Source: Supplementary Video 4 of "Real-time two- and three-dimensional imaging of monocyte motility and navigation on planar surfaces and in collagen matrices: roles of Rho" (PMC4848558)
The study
The authors film living primary monocytes from human blood on flat surfaces and in loose or dense collagen gels, and use inhibitors to test what Rho-ROCK-myosin II signalling does in their movement and chemotaxis.

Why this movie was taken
It is part of the basic description of cell shape on a flat, uncoated plastic surface; no inhibitor is mentioned. Whether an fMLP (chemoattractant) gradient was present is not stated for this movie. Cells are labelled with Alexa Fluor 488 anti-CD14 antibody (green, monocyte surface). Single panel: 3D reconstructions from spinning disk confocal stacks (14 slices, 1.45 µm steps, 60x objective), viewed obliquely over a grid; 1 grid unit = 6.07 µm. Orientation arrows show x, -y and -z. Stacks were taken every 5 s; the recording represents 20 min. No clock is printed, and many file frames are repeats.

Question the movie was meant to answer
What three-dimensional shape do monocytes have while moving on a flat surface, and how does it change over time?

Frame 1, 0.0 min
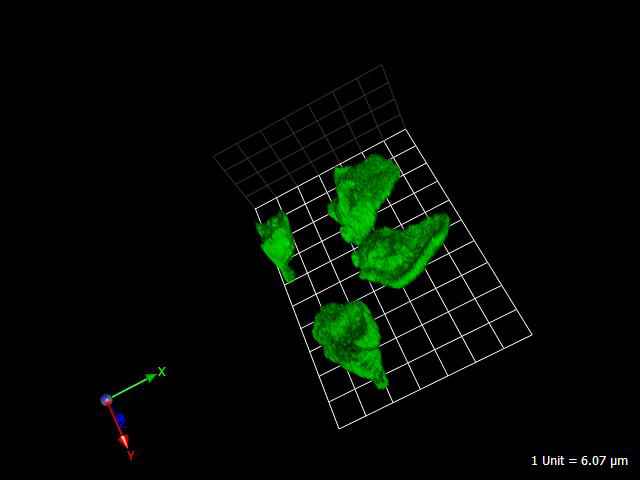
These are living human blood monocytes on uncoated plastic, each outlined by antibody against CD14, a lipid-anchored surface protein, so the signal shows the shape of the membrane but not the cytoskeleton driving it. In crawling leukocytes generally, branched actin polymerization pushes out a broad leading sheet, adhesions (often integrin-based) grip the substrate, and Rho-ROCK-myosin II contraction helps retract the rear. No inhibitor is mentioned here, so the movie asks what three-dimensional shape this machinery gives a monocyte on a flat surface, and how quickly that shape is remodelled.

Four monocytes are already spread and asymmetric, the larger ones roughly 20 µm or more long, rather than round as they would be in suspension. The cell nearest the front of the grid and the one at its side edge each narrow from a wide body to a stalk, probably the tail, or uropod. One of the two central neighbours carries a long, raised rim along its convex side, probably a ruffling lamellipodium; the other fans out at one end and has small knobs near its narrow end. These two look almost joined from this angle, but the top-down projection of the same cells (Supplementary Video 3) leaves about 2 µm between them. The shapes suggest front-rear polarity, but only movement will confirm which end leads.

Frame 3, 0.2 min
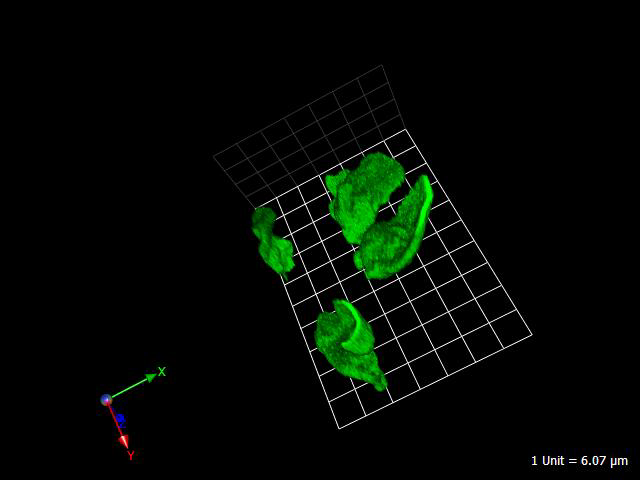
The monocytes are reshaping their membrane sheets in seconds while their bodies stay almost where they were, so this is protrusion and folding rather than crawling. The cell nearest the front of the grid has raised a low fold on its upper surface into a tall, curved sheet, while its tapered tail has hardly moved. Such a sheet is probably a ruffle, pushed out by branched actin and lifting because it has not gripped the plastic. The brighter CD14 rim fits membrane seen edge-on or folded, and need not mean more CD14.

The central neighbour's rimmed sheet has swung round, its far tip shifting roughly 10 µm while the opposite end stays put. That is fast for actin growth alone, so the sheet is probably also bending or partly retracting. The cell at the side edge has thinned its stalk to a thread and now has a rounded lobe at the opposite end, which supports the stalk as its rear, although cropping at the volume's edge could alter that outline.

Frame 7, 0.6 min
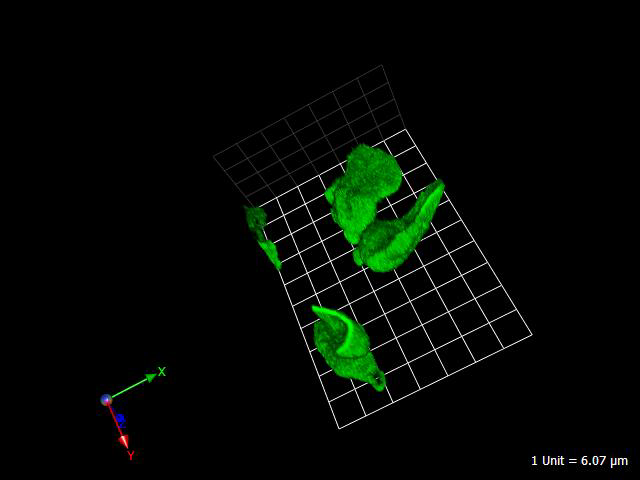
The monocytes keep turning over their upper membrane sheets while their narrow ends stay anchored, so in this half minute protrusion and folding still outpace any travel of the cell body. In the cell nearest the front of the grid, the ruffle's free edge sweeps about one grid unit (6 µm) over the wide end, while the tail stays put. The sheet has persisted as a curved, moving fold, probably because actin keeps building at its edge while its base bends.

The central neighbour's thin rim has spread into a broad, rounded band, and its sheet has narrowed into an arm reaching a few micrometres further out, which suggests partial folding or retraction rather than simple growth. In the other central cell, a side flap shrinks to a knob as the fan extends at its far end, perhaps as protrusion concentrates there.

The cell at the side edge is now only a sliver against the volume boundary, probably cropped, so I withdraw its shape as support for front-rear polarity.

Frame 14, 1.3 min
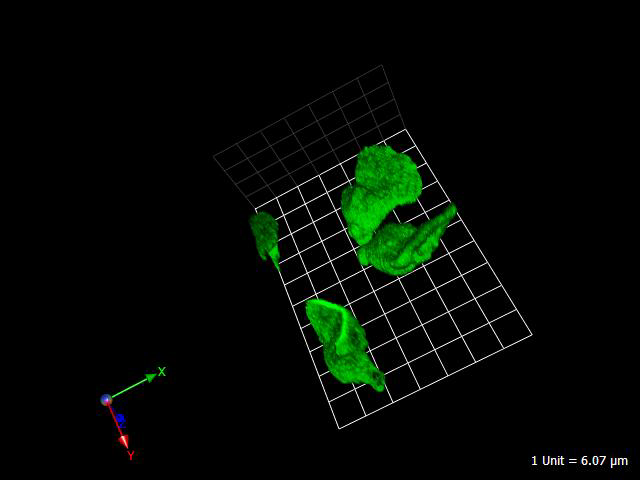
The monocytes are beginning to couple surface remodelling to displacement, most clearly in the fan-bearing central cell. Its flank retracts about 4 µm, absorbing the side knob, while its fan widens by about 5 µm on the opposite flank, mostly in the second half of this interval. Its narrow end shifts the same way by only 2 to 3 µm and rounds into a small knob. This fits actin-driven protrusion on one side with contraction on the other, probably myosin II-assisted, and looks more like a turn or sidestep than directed crawling.

The front cell's ruffle opens into a broad leaf extending away from the fixed tail, and its body narrows behind it, supporting that end as the leading one. The other central cell's rounded band breaks into parallel ridges, probably a buckled sheet. Its arm swings toward the front, then partly back; because its tip appears to meet the volume boundary, my earlier claim that it lengthened is unsafe. The side-edge cell shows a broader lobe again, still probably cropped.

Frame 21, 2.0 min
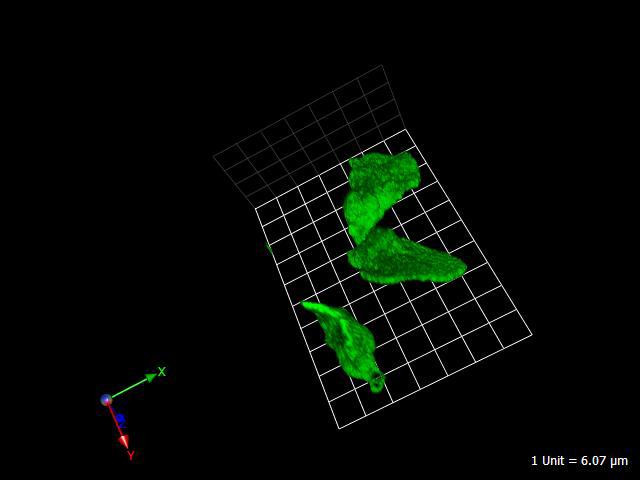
The monocytes are remodelling large sheets without net travel. The central neighbour's arm sweeps toward the front, its tip moving roughly 10 µm over the plastic in about 40 s (more in the oblique view, because its height changes too), while its opposite end shifts only 2 to 3 µm. The arm's parallel ridges smooth into one broad, tapered blade rimmed along its front-facing edge. Seen from above, the blade carries evenly spaced bands, as a slope cut by the optical slices would, so it is probably a raised, poorly attached lamella pivoting at its base, with actin growth reshaping its margin.

The front cell's leaf narrows to a thin blade, by folding, retracting or turning edge-on, while its tail stays in place and rounds into a knob. This weakens my reading of that leaf as a productive leading end.

In the fan-bearing cell, the fan's outer edge looks flatter here, but it has not retracted: from above its thin, dim sheet keeps spreading, with the cell's outline growing from about 255 to 285 µm² while the narrow end holds. This is steady lamella growth, probably actin-driven. The side-edge cell has almost left the imaged volume.

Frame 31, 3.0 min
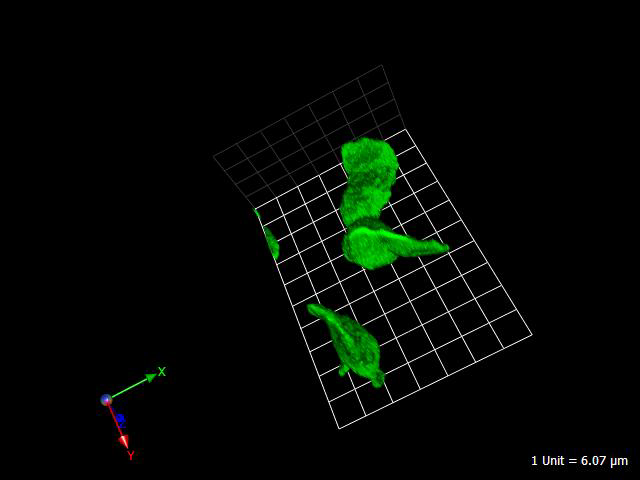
The fan-bearing monocyte is withdrawing its wide sheet, while its arm-bearing neighbour mainly turns its own. In the fan-bearing cell, the outline seen from above shrinks from about 285 to 195 µm² and the outer edge pulls in about 4 µm, mostly in the last 20 s, leaving the thick column seen here. This is true retraction of a thin lamella, probably by actin flow and myosin II contraction, so the fan is transient.

In the arm-bearing cell, the blade narrows and shortens by a few micrometres, then appears as a thin spike that swings away from the front. From above, the same arm is still a sheet about 7 µm wide with a rounded end, so much of the apparent collapse is a tilted sheet seen along its edge. Its rim now runs over the cell as a ridge, uncovering a rounded, front-facing surface that is probably the cell body. A sheet that narrows and tilts together fits a ruffle standing up from the plastic.

The front cell's blade briefly broadens, then narrows to a blunt stalk. A flank flap shrinks to a small spike, possibly a lingering attachment, while the tail stays put. The side-edge cell bulges back into view, so it had not left for good.

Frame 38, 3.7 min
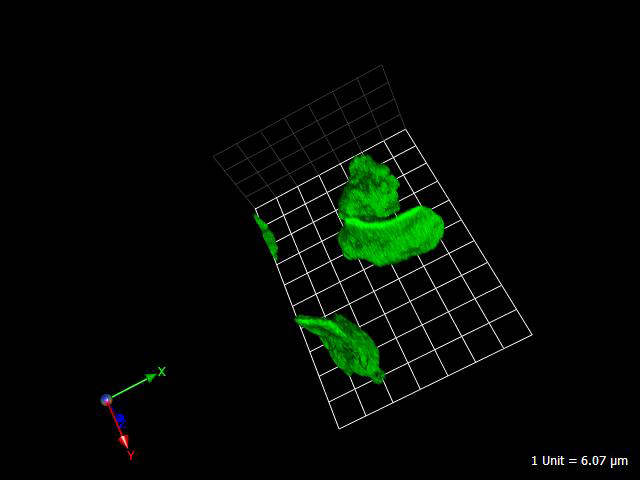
The arm-bearing monocyte raises its sheet into a standing wall. Over two 20 s steps the thin spike broadens into a blade, then becomes a tall, curved wall with a rounded end, while the opposite end of the cell stays put and the reach hardly increases. Seen from above, the same arm thins to a line about 2 µm wide. Matching the two views places the wall's outer end from about 4 µm above the plastic up to the top of the imaged stack, near 20 µm. The bright rim is therefore the upper, free edge of an upright ruffle, and the change is mostly a sheet tilting upright rather than membrane unfolding, with actin probably extending the margin. Free-standing sheets that need no surface to form on are known from neutrophil-like cells (PMC5614560).

The fan-bearing neighbour draws in its far end by roughly 5 µm, leaving a ragged peak over a broader base. This continuing retraction is probably actomyosin-driven and weakens the idea of a redirected front there.

The front cell swings its blade sideways by several micrometres to the volume boundary and raises a second fold beside it. Its flank spike is absorbed, perhaps after an attachment released, but the tail barely moves, so net travel remains small.

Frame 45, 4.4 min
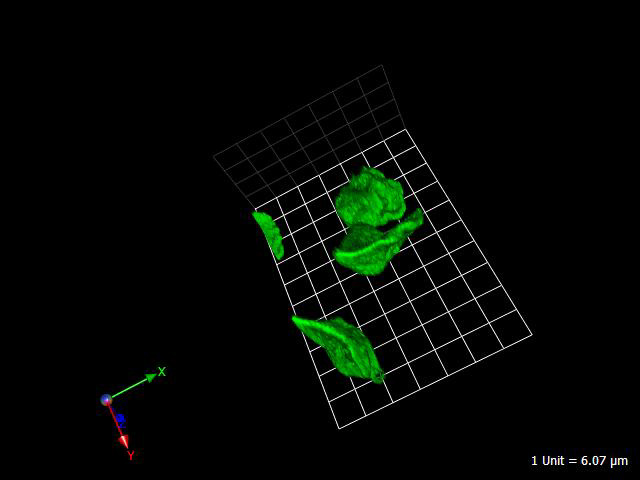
The arm-bearing monocyte is tipping its upright wall over toward the front. In this oblique view the wall becomes a narrow, twisted arm, but from above the thin line opens into a sheet again and the cell's outline grows from about 130 to 195 µm², so the sheet is lowering rather than disappearing. Its tip draws back by roughly 3 µm. The bright rim leaves the edge facing the neighbour and crosses the cell toward the front, exposing a rounded, dimmer surface behind it, the cell body the wall had hidden. A rim that travels across the cell here is the free edge of a ruffle swinging over, with actin at its margin probably still growing.

The fan-bearing cell lowers its peak and wrinkles its surface into ridges, but its outline barely changes from above (about 155 µm², far edge in by about 1 µm). It holds a compact, folded shape, as if retracted membrane were being stored in folds and its polarity weakening.

The front cell's blade thins to a blunt stalk, then reopens within one 20 s step as a pointed sheet, its crest running back toward the still-fixed tail. The side-edge cell again shows more of itself but remains cropped.

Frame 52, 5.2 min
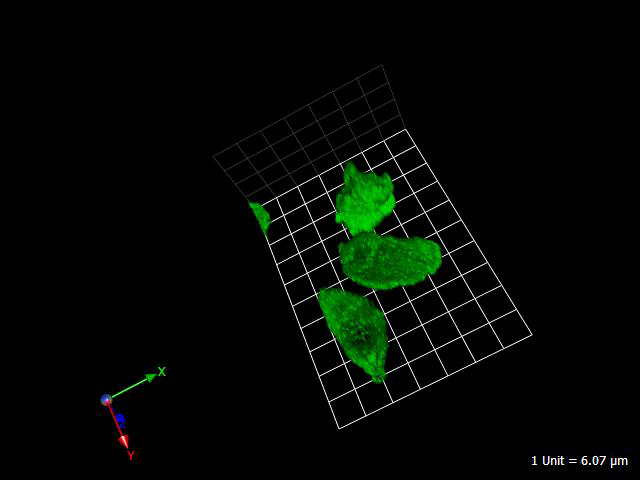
The arm-bearing monocyte lays its sheet down and spreads it, so it gains footprint without its rear or body moving far. The bright rim crosses to the front-facing margin and fades as the twisted arm widens into a paddle, then a broad oval, while the opposite end stays put. From above, the outline grows from about 195 to 275 µm² in the first 20 s, its front-facing edge moving about 4 µm, and then only to about 290 µm². An edge this fast suggests that much of the gain is a raised sheet coming to rest, with actin growth adding to it. At 5.2 min its outer edge lies close to the level of the plastic, although the surface label cannot show whether it grips.

The front cell keeps its crest at first, then loses it late as its blade opens into a wide leaf swung toward the arm-bearing cell; its tail still holds. The dark central patch is dim rather than unlabelled: from above CD14 signal continues across it, as expected for membrane seen face-on over the cell body.

The fan-bearing cell raises jagged peaks and narrows slightly but stays compact. More of the side-edge cell has left the volume.

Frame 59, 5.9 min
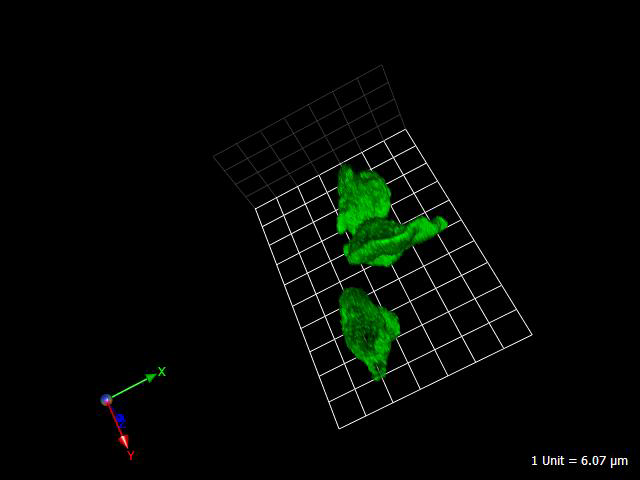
The arm-bearing monocyte holds its broad sheet open for roughly half a minute, then lifts it again within one 20 s step, so the smooth spread at 5.2 min was another transient phase. Its front-facing margin draws in by about 5 µm, a bright crest now runs lengthwise over the dimmer surface, and the arm narrows and swings several micrometres away from the front. The arm's tip reaches 3–4 µm further out than at 5.2 min, so the cell is peeling and tilting its sheet rather than fully retracting it. Such quick lifting suggests that much of the sheet was weakly attached, with cortical tension or myosin II perhaps helping to fold it.

The front cell draws in its leaf's pointed corner and rounds it while a flap bulges from the opposite flank, so protrusion shifts sides around a still-fixed tail. Its dim patch persists over the body.

The fan-bearing cell smooths one jagged peak into a rounded shoulder. The side-edge cell has left the imaged volume.

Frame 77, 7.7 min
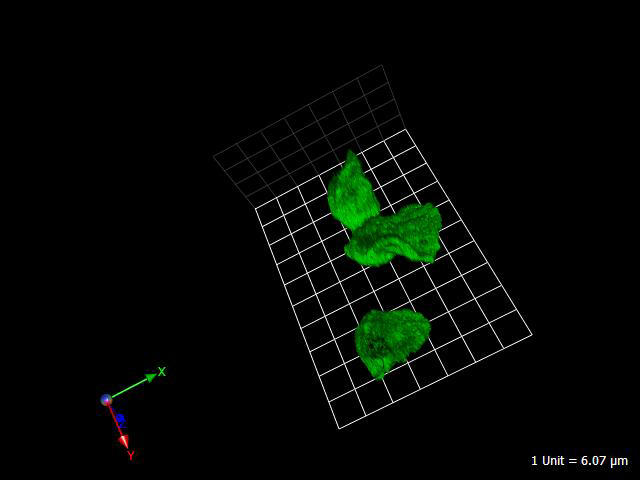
The monocytes are redirecting their protrusions around fixed points, so they change heading without travelling. The front cell draws in its old leaf by about 5 µm and resorbs the jagged flank flap as it broadens into a disc. It then pushes a smooth lobe roughly 5 µm out on that same flank, while its tail stays put. This fits actin growth shifting around the margin, with a lasting attachment at the tail. The grid briefly shows through the dark patch, where the face-on surface label is dimmest over the cell body.

The arm-bearing cell stays folded around a thick crest at first, then flares its tip. In the oblique view this looks like one sudden step, but from above the tip widens steadily, from about 10 to 19 µm in roughly a minute, with hardly any gain in reach. A raised sheet coming down as its margin grows sideways fits this better than one sudden unfolding. The straight outer edge lies about 3 µm inside the volume boundary, so it is the cell's own margin.

The fan-bearing cell merges its peaks into one pointed tip, draws in one flank and bulges at the other. This teardrop suggests renewed polarity, but not which end leads.

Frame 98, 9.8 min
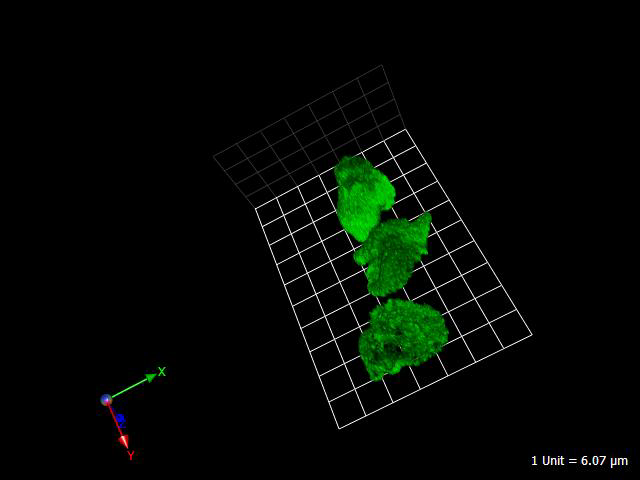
The arm-bearing monocyte turns its main protrusion through roughly a right angle, toward the front cell, and reaches it. The flared arm first closes into a compact sheet, leaving one corner as a thin spike. A front-facing lobe then forms, briefly crossed by a bright curved crest, probably a ruffle. Within about 40 s the crest disappears and the lobe lengthens by about 5 µm while the spike retracts about 4 µm, which fits actin growth at the new front and contraction of the old one. The opposite end shifts only 2 to 3 µm. A thin gap still shows in the oblique view, but the dimmest sheets are poorly rendered there; from above the lobe meets the front cell's margin at about 9.4 min and overlaps it by 9.8 min.

The front cell narrows to a leaf, then opens into a ragged disc around a fixed tail, its outline growing from about 165 to 220 µm², so its own margin also advances into this meeting.

The fan-bearing cell blunts its point, keeps its narrow end in place, and pushes out a short process and a thin, dim sheet on one flank, extending that side by about 4 µm. Its body shifts only 1–2 µm, so this is new protrusion rather than travel.

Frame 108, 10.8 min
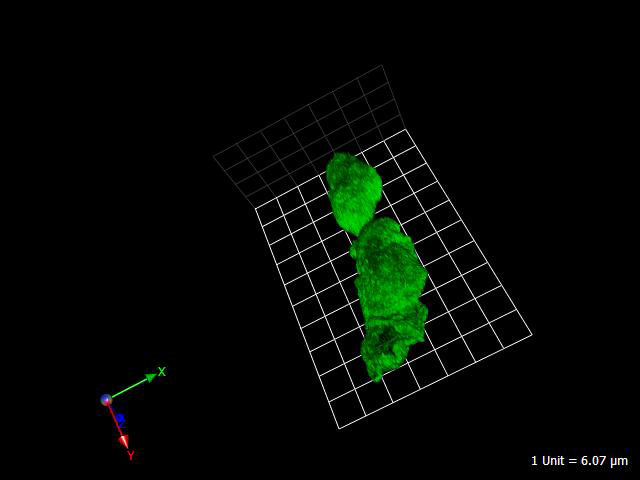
The arm-bearing monocyte turns its new lobe into a broad leading sheet that widens over the front cell's margin, turning a narrow contact into an overlap about 12–14 µm wide. In the oblique view the sheet's visible edge advances roughly 6 µm in a minute; from above the gain is only a few micrometres and the main change is in width, while the old spike rounds into a knob and is absorbed. This supports actin-driven extension at one dominant front, as suggested at 9.8 min. The opposite end holds, so the cell elongates rather than travels.

The front cell draws in its far flank by about 3 µm, mostly early, then crumples into a ragged, folded sheet around its fixed tail. Contact may have triggered or squeezed this, but the same cell folded earlier without touching, and the neighbour overlies part of it. The grid shows through its dark patch again, where surface label over the body is dim.

The fan-bearing cell draws in its bulging flank by about 2 µm while its far end extends about 3 µm, and its body centre moves about 2 µm that way, away from its neighbour. This is a small step, but it now has a direction.

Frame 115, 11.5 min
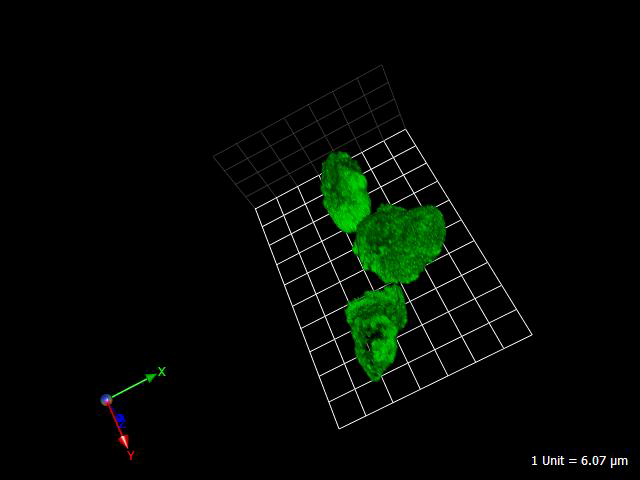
The arm-bearing monocyte gives up its front-facing sheet and builds a new front toward the side where its old arm had extended. In the first 20 s it withdraws the sheet by about 7 µm, ending the broad contact with the front cell, while a side lobe grows 6 to 7 µm; further spreading is slower. The opposite end again holds, so the sustained advance at 10.8 min was not a lasting front. Contact may have prompted the reversal, as in contact inhibition of locomotion in other cells, but this cell has also switched direction without contact.

The front cell's ragged edge now occupies space the neighbour's sheet had covered, so the sheet had overlain it, or it has since extended. It stays folded after the sheet leaves, so sustained squeezing is not needed. Later its wide end swings 4 to 5 µm sideways around the fixed tail.

The fan-bearing cell draws in one flank by about 2.5 µm while the other advances about 1 µm, mostly early, continuing its sidestep.

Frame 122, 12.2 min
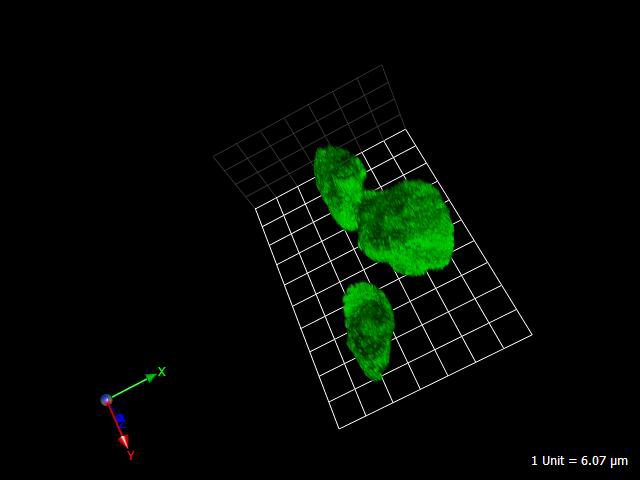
The arm-bearing monocyte builds its new side lobe into one broad sheet, supporting the front switch reported at 11.5 min. In the first 20 s the lobe's back corner advances roughly 6 µm as the notch fills, while the front-facing margin draws in about 2 µm. Ridges near the outer edge then merge into a smoother, rounded surface, and outward growth stops close to the volume boundary. The sheet's outer edge lies near the level of the plastic, so this is a low, spread lamella rather than a wall, and actin-driven extension fits it well. Now about 20 µm across, the cell looks less polarized, and its opposite end shifts only about 1 µm. From above, a smaller lobe also closes the gap of about 2 µm to the fan-bearing cell, so these neighbours now touch in outline.

The front cell smooths its crumpled sheet into a narrow leaf, withdrawing the corner nearest its neighbour and opening a gap of about 7 µm while its tail holds. The grid no longer shows through its surface as the dim patch over its body brightens.

The fan-bearing cell swings and extends its far end about 2 µm around a nearly still narrow end, so it stretches away from its neighbour rather than sidestepping bodily.

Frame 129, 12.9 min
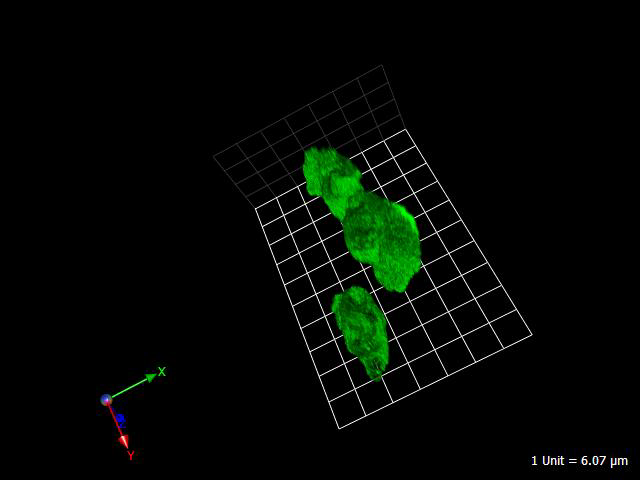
The arm-bearing monocyte folds its broad side sheet back into an elongated cell, so the spread shape at 12.2 min was another brief phase. In the first 20 s the sheet swings toward the front but stays wide. Over both steps its outer margin draws in by about 7 µm, faster in the second half, leaving a CD14-bright rim on the side away from the front, and the gap to the front cell narrows from about 7 to 4 µm. This fits a weakly held sheet pivoting and lifting, probably with contraction, rather than a front pulling the cell along. The rounded body emerges beside the sheet, its margin shifting slightly in the opposite direction.

The front cell peels a ragged flap from its wide end, then largely closes the notch beside it, its surface wrinkling while its tail holds; that fixed tail argues against stage drift. The fan-bearing cell extends its far end by 2–3 µm into a process pointing away from its neighbour and raises a mid-cell fold. Its narrow end looks shortened in the oblique view because the neighbour stands in front of it; from above it is still there, and the two cells stay in contact in outline.

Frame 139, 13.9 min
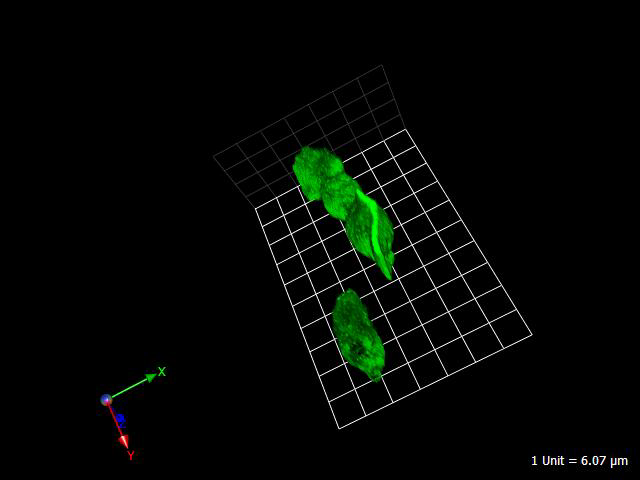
The arm-bearing monocyte keeps lifting its side sheet until it stands as a ridge along the cell, so the folding seen at 12.9 min has continued. The outer margin draws in by 4–6 µm, and the CD14-bright rim thickens into a continuous crest that moves inward across the cell, uncovering dimmer surface behind it. The tip sharpens and pulls back 2–3 µm. From above, the sheet is now a line about 2 µm wide, which confirms an upright ruffle: its membrane is seen edge-on, and that alone can make the crest bright. Actin flow or contraction probably helps to draw it in, and the cell body rounds up beside it.

The fan-bearing cell is now moving as well as reshaping. Its far end advances about 3 µm away from its neighbour, its narrow end follows by 1–2 µm, opening a small gap, and its mid-cell fold becomes a cleft between two lobes. Its centre has moved about 10 µm in that one direction since 10.1 min, roughly 2.7 µm/min, with a leading process ahead of a rounded body, so its small steps add up to crawling.

The front cell smooths its surface and tapers its far end while bulging near the fixed tail, so its bulk shifts rearward. A dim patch reappears there over its body.

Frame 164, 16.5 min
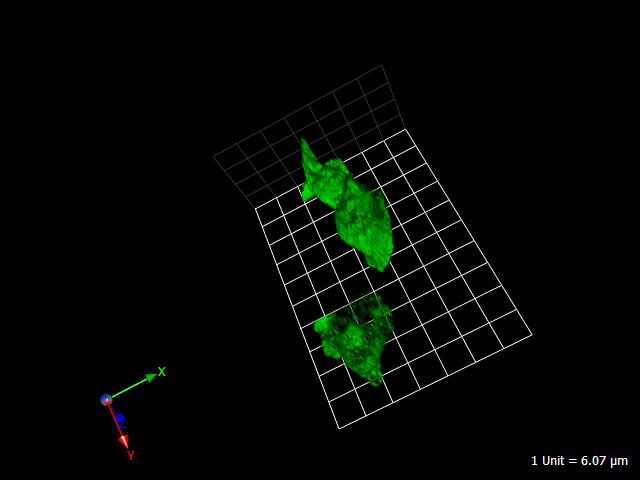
The front monocyte spreads a thin lamella while its tail stays fixed. A faint sheet creeps out along one side of its far end, its edge advancing about 5 µm between 14.3 and 15.8 min, or 3–4 µm/min, a pace that fits actin-driven growth. The oblique view shows only patches with the grid showing through, then a sudden opening to roughly 17 µm across. From above the sheet is continuous, smooth and dim, about half as bright as the cell body, and it widens steadily, so the jump is mostly thin membrane becoming bright enough to be rendered. Late on, the other flank pushes out a CD14-bright knob.

The arm-bearing cell lays its crest down: the ridge shifts sideways, dims and disappears, leaving one smooth surface. A side lobe extends about 3 µm and is absorbed, while the tip withdraws 6–7 µm, then partly re-extends. A short process on its opposite side meets the fan-bearing cell from about 15.0 min.

The fan-bearing cell's far end turns into a pointed spike and a small side knob, mostly in one 20 s step. It also runs into the edge of the imaged volume, so part of that change is cropping, but spiky processes on its flank are seen from above and could be retraction around lingering attachments.

